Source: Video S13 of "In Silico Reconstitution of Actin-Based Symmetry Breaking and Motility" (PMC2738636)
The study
The authors combine a computer model of a viscoelastic network with cell-free experiments to ask how actin networks built on a bead generate force and movement. No cells are present: polystyrene beads evenly coated with ActA, which activates the Arp2/3 complex to nucleate actin at the bead surface, are placed in a mix of purified proteins including actin, Arp2/3 and capping protein.

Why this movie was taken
It is the experimental record of network motion around a motile bead, for comparison with simulated network tracks. It is fluorescent speckle microscopy: a low dose of fluorescent actin (TMR-labelled, about 1 in 3,000, in the speckle conditions given for another figure; probably the same here) leaves bright speckles that mark points in the network. The bead is the dark disc; grey signal is labelled actin. Methods give 5 µm beads, but this bead looks somewhat larger against the scale bar. Single panel, 122 frames; printed clock 23.00 to 34.62 min, so about 5.8 s apart if evenly spaced. Scale bar 5 µm.

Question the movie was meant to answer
How do points in the actin network move relative to the bead and to one another over time?

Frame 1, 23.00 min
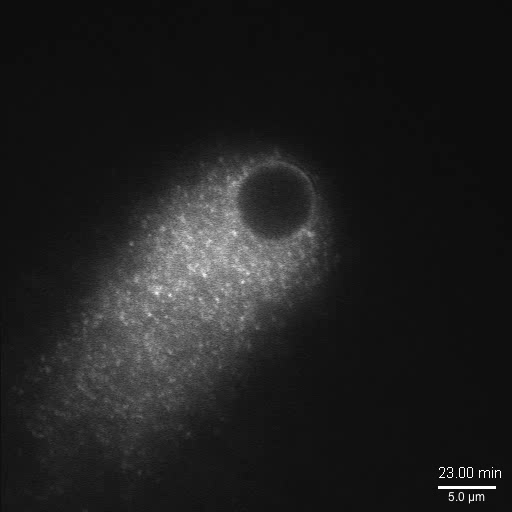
This bead has already broken symmetry: its actin network is now a long, one-sided tail, and the ActA-coated surface is probably still feeding it. ActA activates Arp2/3, which branches new filaments off existing ones at the bead surface. Growing ends add actin until capping protein stops them, so new network inserts at the bead and pushes older network outward. In related bead work, the first shell is stretched as it is displaced over the curved surface until it tears, and the bead then escapes through the gap; that step came before this movie.

The network trails about 30 µm behind the bead and is wider than it, with flanks reaching forward along both sides. Only a thin actin rim covers the opposite face, presumably the leading one. Since ActA coats the bead evenly, that rim suggests assembly continues at the front, with the new network perhaps stretched thin or drawn rearward. Actin signal fades far from the bead, through disassembly, spreading or loss of focus.

The sparse labelled subunits act as fixed marks in the network. Their paths will test whether the tail moves as one solid block or deforms, particularly where network from the front and sides joins it. One frame cannot yet show motion.

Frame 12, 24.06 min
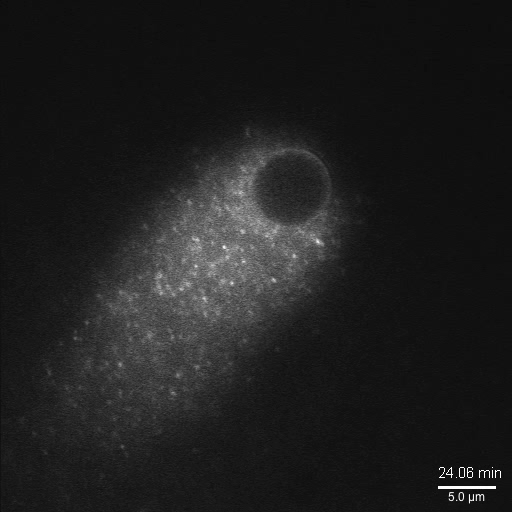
The bead keeps moving as its ActA surface builds new network behind it. It advances about 1.8 µm in 1.06 min (roughly 1.7 µm/min), away from the tail. Speckles more than about 12 µm back shift only 0.1–0.2 µm against the field, so the older tail stays nearly fixed and the bead leaves it. The youngest tail is less still: several speckles 1.5–3.5 µm behind the rear surface creep about 0.3–0.6 µm forward, as if drawn slightly after the bead. The space it vacates stays filled with actin, as expected if Arp2/3 branching and filament growth continue at the rear surface.

The flank behaves differently. A bright clump beside the bead moves about 1 µm outward, almost at right angles to the travel direction, and ends up behind the bead's side. Fainter speckles beside the leading half on the same flank move 1.2–1.5 µm outward in the same time. This network is therefore not one rigid block: network grown at the front and side spreads laterally as it joins the tail, probably pushed by newer network inserted beneath it. That may explain why the tail is wider than the bead.

The front rim stays thin. The whole tail dims, which may be largely photobleaching, so it is weak evidence for disassembly.

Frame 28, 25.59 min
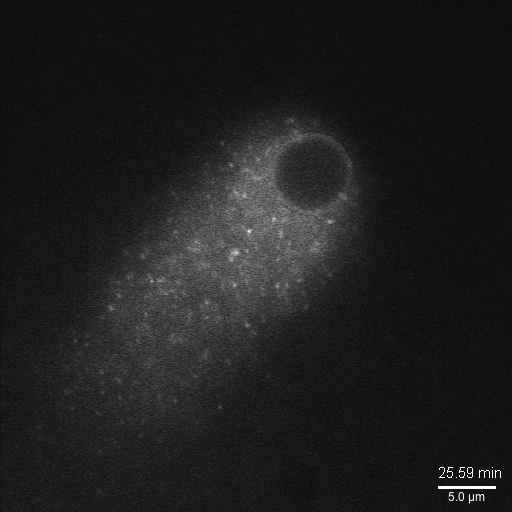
The bead keeps propelling itself at a nearly steady pace, about 2.3 µm in 1.5 min (roughly 1.5 µm/min), while its surface keeps adding network that fills the space behind it. An isolated bright speckle in the tail goes from about 2.4 to 4.3 µm behind the bead surface, yet shifts only about 0.5 µm in the field. Network more than about 9 µm back does not show this forward shift, so field drift does not explain it: the old tail is anchored, while the young tail creeps slightly after the bead.

The flank clump that was spreading outward moves a little further until about 24.5 min, then roughly holds its place as the bead passes, becoming dimmer and more diffuse. Lateral push thus seems strongest in network beside the bead; once the curved surface has gone by, spreading slows sharply and the network becomes tail.

A bright spot on the leading half of the rim at about 24.8 min comes off the surface by 25.4 min, moving about 1 µm across the travel direction and about 0.5 µm forward. This hints that front actin is pushed off and feeds the flank, though the spot fades soon afterwards. Another spot, bright at the bead's side at 25.6 min, lies farther back and is probably a different piece of network.

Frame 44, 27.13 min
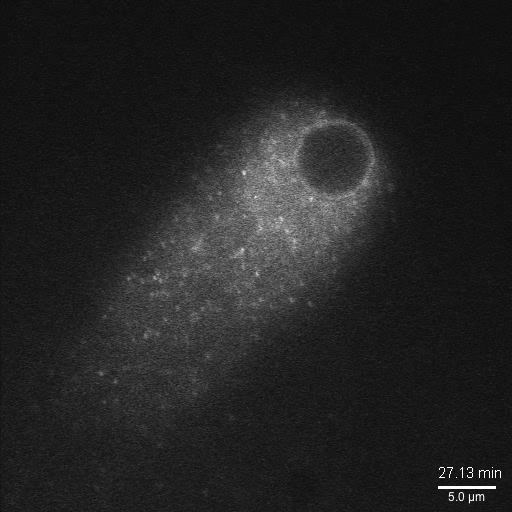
The bead's leading face is making network too, and this network is pushed off the surface and swept sideways toward the flank. A speckle just outside the front quadrant at about 26.1 min can be followed frame by frame to 27.1 min as it moves roughly 3 µm, almost all of it across the direction of travel. Its gap from the surface widens from about 1 to 2.5 µm, and because it also moves about 1 µm forward it is still beside the leading half at the end. A detached cluster drifting in solution could do this, but the steady path fits attached network, probably displaced by filaments assembling beneath it. Other speckles beside the bead, on both flanks, move about 0.8–1.5 µm outward over the interval, more slowly but in the same sense.

The bead still advances about 1.5 µm/min. An interior tail speckle goes from about 2 to 3.8 µm behind the surface, yet it and a nearby cluster each creep only about 0.5 µm forward. Network far down the tail does not creep, so this is not drift of the field: the near tail appears to be pulled slightly after the bead, perhaps through its connected flanks.

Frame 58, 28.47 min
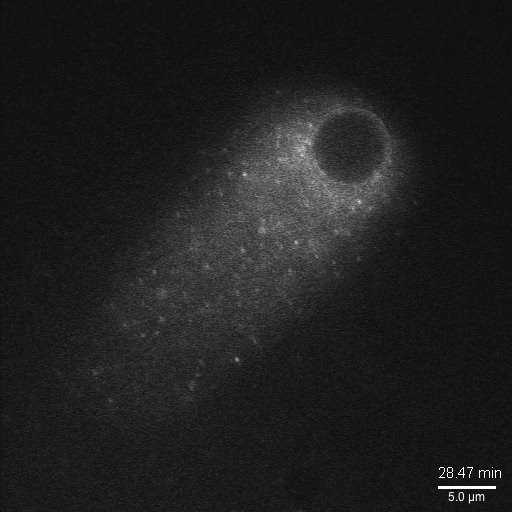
The bead keeps pushing off network born at its rear surface, while the older tail behaves almost as a fixed anchor. The bead advances about 1.8 µm in 1.34 min (about 1.3 µm/min, perhaps slightly slower than before). A mid-tail speckle and one nearer each side of the tail, 5–8 µm behind the surface at the start, all shift by no more than about 0.2 µm. They agree with one another, so field drift is small here. The earlier forward creep was seen closer in, and may therefore fade as network ages or lies farther from the bead.

A bright cluster appears against the rear surface by about 27.6 min and stays nearly put as the bead pulls away, opening a gap of roughly 1 µm. Actin fills that gap, as expected if ActA and Arp2/3 keep assembling filaments there, though the cluster itself could have entered focus.

On one flank, a speckle already behind the bead's side edges outward about 0.4 µm by 28.0 min, suggesting that sideways spreading lingers briefly after the bead passes.

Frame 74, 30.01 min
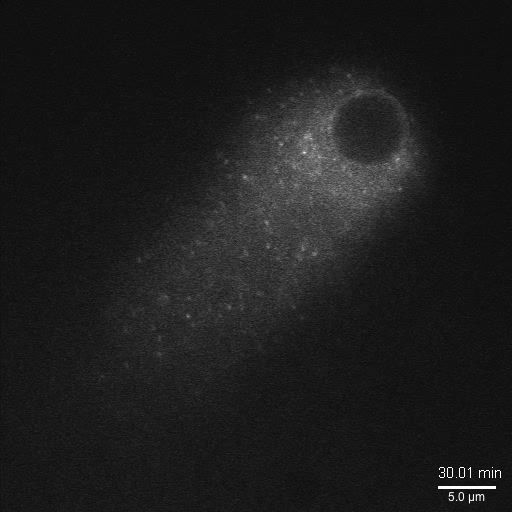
The bead keeps its steady propulsion by building fresh network at its rear, which older tail holds in place. It advances about 2.2 µm in 1.54 min (roughly 1.4 µm/min), within error of the previous pace. The bright rear cluster, only about 1 µm off the surface at the start, is now about 2.2 µm behind, yet moved no more than a few tenths of a micrometre in the field. A persistent speckle 6 µm back shifts only about 0.2 µm. Almost all the widening gap is therefore bead advance, with actin filling the space, presumably through continued Arp2/3-driven assembly.

On the forward flank, a speckle visible from about 29.2 to 29.7 min appears to move 0.7 µm outward, mainly across the travel direction, agreeing with earlier signs of sideways extrusion there. The other flank shows the same behaviour: a speckle beside its leading half moves about 1.5 µm outward over the interval.

Several far-tail speckles disappear and the tail dims. Bleaching, focus change or filament loss could each explain this.

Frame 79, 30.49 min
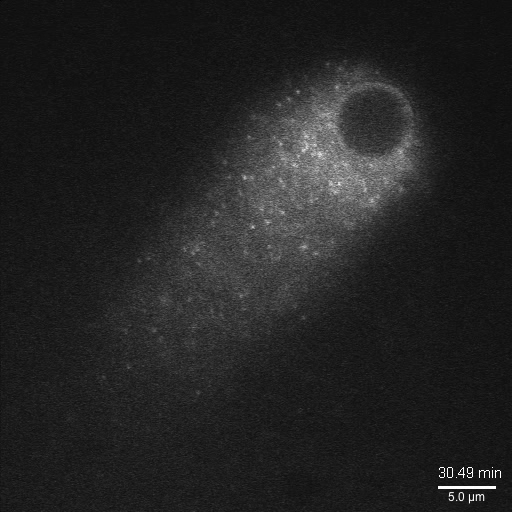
The bead keeps propelling itself at about 1.6 µm/min, advancing roughly 0.8 µm while the tail it pushes against stays anchored. Its course also begins to veer, by roughly 15–20°, toward one flank, though this short step fixes the angle only loosely. Three mid-tail speckles shift by less than about 0.2 µm. The bright rear cluster also holds its place as its gap from the bead grows from about 2.3 to 2.8 µm, and actin still fills that space, probably through continued ActA- and Arp2/3-driven assembly at the surface.

Sideways spreading grades off from front to rear. On the flank toward which the bead veers, a row of speckles near the outer edge moves outward by 0.4–0.5 µm where it lies ahead of the bead's centre, by about 0.3 µm level with it, and by no more than 0.2 µm a few micrometres farther back. A speckle nearer the surface also edges outward by about 0.4 µm. A single speckle on the other flank, already behind the bead's side, barely moves. Spreading thus depends on how far the bead has passed, and reaches the outermost network, not only the layer next to the surface.

The network looks brighter again, and a cluster emerges about 3 µm behind the surface, too far back to be newly assembled there. Focus or illumination changes thus contribute to the fluctuations, so the earlier dimming need not mean filament loss.

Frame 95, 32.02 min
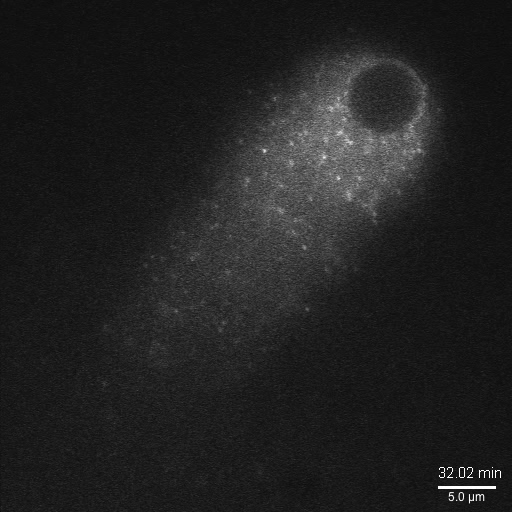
The bead keeps moving at about 1.5 µm/min (roughly 2.2 µm in 1.53 min), but its path now lies about 15° off the long axis of the older tail. The interior speckles barely move, so field drift does not explain this. Pushing or restraint by the two flanks has probably become slightly unequal, which would turn the bead.

The anchoring pattern holds. From about 31.3 min, a speckle behind the bead goes from about 3.7 to 4.7 µm from the surface while shifting no more than about 0.3 µm in the field. Actin fills the vacated space, consistent with continued assembly at the bead surface.

The flanks differ. On the side toward which the bead turns, the row of outer speckles moves a further 0.7–1.1 µm outward and drifts about 0.3–0.7 µm rearward, so the bead passes it while it is still spreading. On the other side the few speckles that can be followed spread less. There a short row of speckles forms a strand jutting past the network's edge by about 31.5 min, already some 6 µm from the bead surface, then nearly keeps its position and shape. It may be a filament bundle or the edge of a fold or small tear in strained network, though it could simply have come into focus. Its stillness fits the view that flank network stops deforming well behind the bead.

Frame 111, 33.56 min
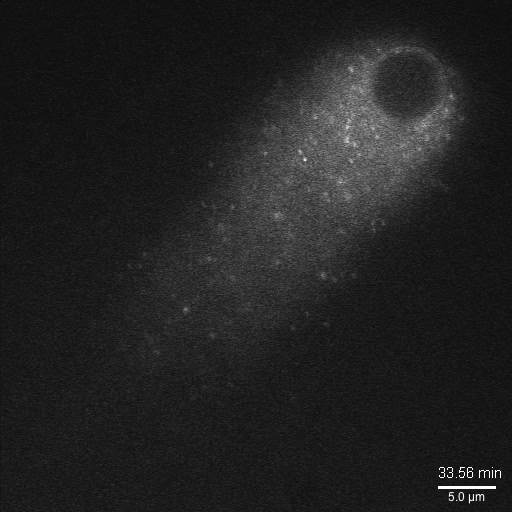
The bead swings back past the axis of its older tail: having veered about 15° toward one flank, it now heads about 20° toward the other, a change of course of roughly 35°, still at about 1.4 µm/min (about 2.2 µm in 1.54 min). Whatever imbalance of push or restraint turned it before has therefore not lasted but reversed. In other work, turning of fast spherical beads fits random events in the growing network (PMC3486854); the cause cannot be seen here.

The rear network still holds fast. A cluster behind the bead goes from about 1.9 to 3.1 µm from its surface by 32.8 min while shifting no more than about 0.2 µm, and actin fills the space. A speckle near the tail's edge creeps only about 0.3 µm over the whole interval.

The forward side is the mobile part. A speckle at the bead's surface at 33.1 min is nearly 1 µm clear of it by 33.6 min, moving outward and somewhat forward. It can be followed in every frame between, and is probably network displaced by filaments assembling beneath it.

A row of speckles appears more than 3 µm behind the bead, too far back to be newly assembled at its surface, so it probably came into focus.

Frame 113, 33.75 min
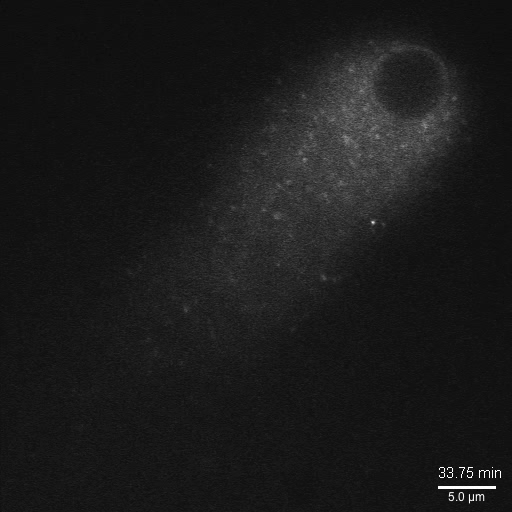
The bead keeps being propelled off an anchored tail; over just 11 s it advances about 0.3 µm, in line with its earlier pace. Tail speckles from just behind the bead to over 20 µm back stay within about 0.1–0.2 µm. One near the rear surface holds its place while its gap from the bead widens from about 2.0 to 2.4 µm. The interval is too short to judge the new course.

On the forward side, the speckle that had just left the surface edges about 0.3–0.4 µm outward, now mainly across the travel direction. That fits continued sideways extrusion, but is near the limit of measurement.

A speckle about 9 µm behind the bead, at the tail's edge, brightens abruptly within 6 s. The same site flared for single frames several times between about 32.6 and 33.3 min without moving, so this is more likely a flickering label, or a mark moving in and out of focus, than new growth or fresh binding. The row behind the bead loses contrast as the whole field dims by roughly a fifth, so its fading says nothing about the filaments, and the surrounding network stays put.

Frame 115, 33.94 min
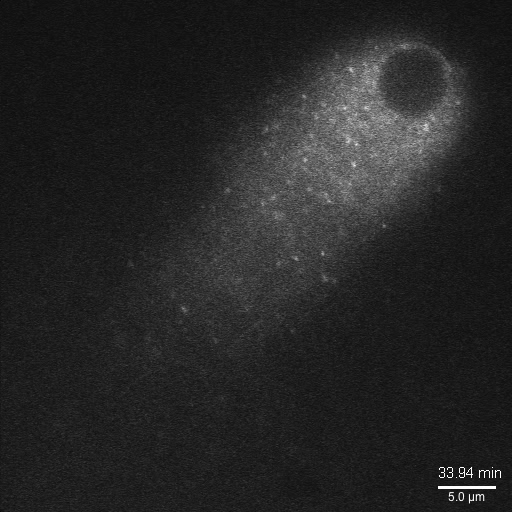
The bead keeps pushing off an anchored tail, advancing a further 0.3–0.4 µm in about 11 s, within error of its earlier pace. Tail speckles out to more than 20 µm behind move no more than about 0.2 µm. One near the bead's rear side stays put while its gap from the surface widens from about 2.1 to 2.5 µm, so bead advance alone accounts for that separation.

The network beside the bead still deforms. The speckle followed on the forward flank shifts about 0.4 µm, mostly across the travel direction, extending the outward path seen earlier and strengthening the case for sideways extrusion, probably by filaments assembling beneath it.

The flickering mark at the tail's edge halves within 6 s and is then gone while its neighbour stays, another short flare in the same place. An interior speckle flares just as briefly without moving. Both fit fluorophore blinking or a mark crossing the focal plane, not network turnover. Tail and empty background brighten together, so this need not mean extra assembly.

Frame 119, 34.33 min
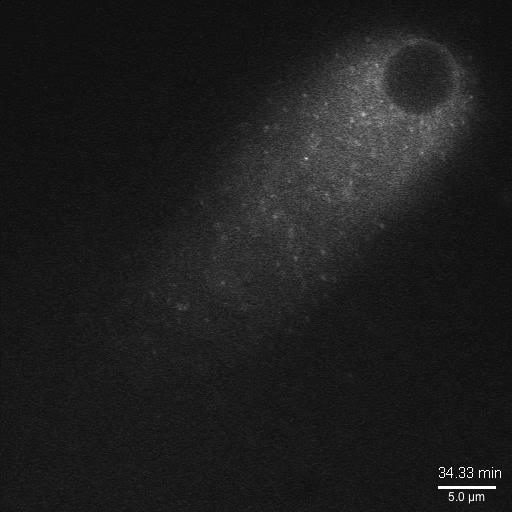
The bead is still being driven off an anchored tail, advancing about 0.6 µm in 0.39 min (roughly 1.5 µm/min, the same as its earlier pace). Speckles from the inner tail to more than 20 µm behind it stay within about 0.2 µm. One behind the bead, clear from 34.14 min, keeps its place while its gap from the surface widens from about 2.4 to 2.8 µm. Actin still occupies that space, presumably through continued Arp2/3-driven assembly at the surface.

On the forward flank, the tracked speckle shifts another 0.3–0.4 µm by 34.14 min, this time about as much forward as outward, while its gap from the bead grows slightly. Side network may thus be partly dragged along as it is pushed off. A speckle farther forward at 34.33 min could be the same one, but the link is uncertain.

The tail dims abruptly in the last 6 s while a bright interior speckle persists in place, which fits an illumination or focus change better than sudden filament loss.

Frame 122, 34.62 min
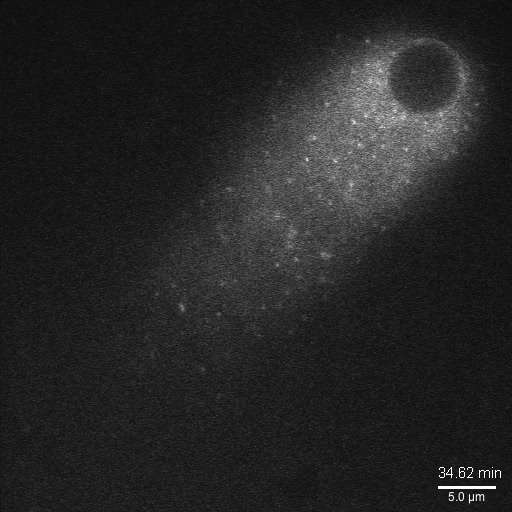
The bead is still propelled by the network it builds, advancing about 0.5 µm in 0.29 min (roughly 1.6 µm/min). The tail continues to anchor it: the bright interior speckle and marks out to more than 20 µm behind stay within about 0.2 µm. A speckle near the rear surface fades but holds its place, while its gap from the bead widens from about 2.8 to 3.1 µm.

The forward flank remains the mobile region. A speckle beside the leading face at 34.33 min can be followed in every frame as it moves about 0.8 µm, mainly across the tail axis, with its gap from the bead growing by about 0.3 µm. At nearly 3 µm/min this matches the fast sideways displacement seen near 26–27 min, and again suggests that filaments assembling at the surface push older network outward before it settles into the tail.

Actin signal recovers within 6 s of the earlier abrupt dimming, with its speckle pattern largely intact, so that dip was not filament loss.

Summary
The ActA-coated bead propels itself by building branched actin at its surface and pushing against the network it has already made. It had broken symmetry before 23.00 min, so the movie shows only the motile phase. From 23.00 to 34.62 min the bead travelled about 17 µm at a nearly steady 1.4–1.5 µm/min. The tail stayed almost fixed in the field beyond about 9 µm behind the bead, and actin kept filling the space the bead vacated, presumably through Arp2/3-driven assembly. Closer in, the tail's core crept slowly after the bead. A thin rim persisted over the leading face. Network beside and ahead of the bead deformed most: on both flanks, throughout the movie, it moved outward across the travel direction, then slowed steadily as the bead passed. This probably makes the tail wider than the bead. The course wove from side to side, most clearly after 30 min. Brightness fell overall but also dipped and recovered within seconds, so dimming mostly cannot be read as filament loss.

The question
The movie answers it clearly for the tail and flanks, less completely for the front. Old tail speckles fall behind the bead as fast as it advances and barely move relative to one another. Near the bead, points separate in a graded way. Single speckles off the leading face moved sideways at 2–3 µm/min (26.1–27.1, 33.1–34.1 and 34.3–34.6 min). Flank network typically moves outward at about 1 µm/min beside the leading half, 0.5–0.7 level with the bead's centre or just behind, 0.1–0.3 by 3–5 µm behind the centre, and 0.1 or less farther back. Paths therefore splay outward beside the bead, then freeze into tail. Along the core, network 1–2 µm behind the surface follows the bead at about 0.3 µm/min, fading to none by about 9–12 µm, while the outermost flank tends to drift rearward, more clearly on one side. Fast speckles near the front are few, and one focal plane hides vertical motion.

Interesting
1. The front rim stays thin for the whole movie although front network moves away sideways. Assembly there may be balanced by stretching and sideways removal. Simulations of such beads attribute smooth motion to sustained ripping of network at the front (PMC2737101); no tear is resolved here. I am moderately sure of the balance. Adding actin of a second colour midway would show whether new filaments insert at the front, and photobleaching the rim would show its renewal.

2. The bead weaves about its own tail: its heading veers about 15° toward one flank (30.0–32.0 min), then swings by roughly 35° to lie about 20° toward the other (32.0–33.6 min), while the tail stays put. Unequal flank pushing or restraint could steer it, with the imbalance reversing. The weaving is certain, the cause is a guess; in other work, turning of fast spherical beads fits random events in the growing network (PMC3486854). Cutting one flank with a laser should turn the bead predictably.

3. The young tail core creeps forward at up to a fifth of the bead's speed, whereas far tail does not, so field drift is not the explanation. Stretched flanks may pull on it, or the bead may drag network still attached to its rear. The creep is fairly certain, its cause is not. Severing the flanks, or weakening the attachment of filaments to the surface, would separate the two.

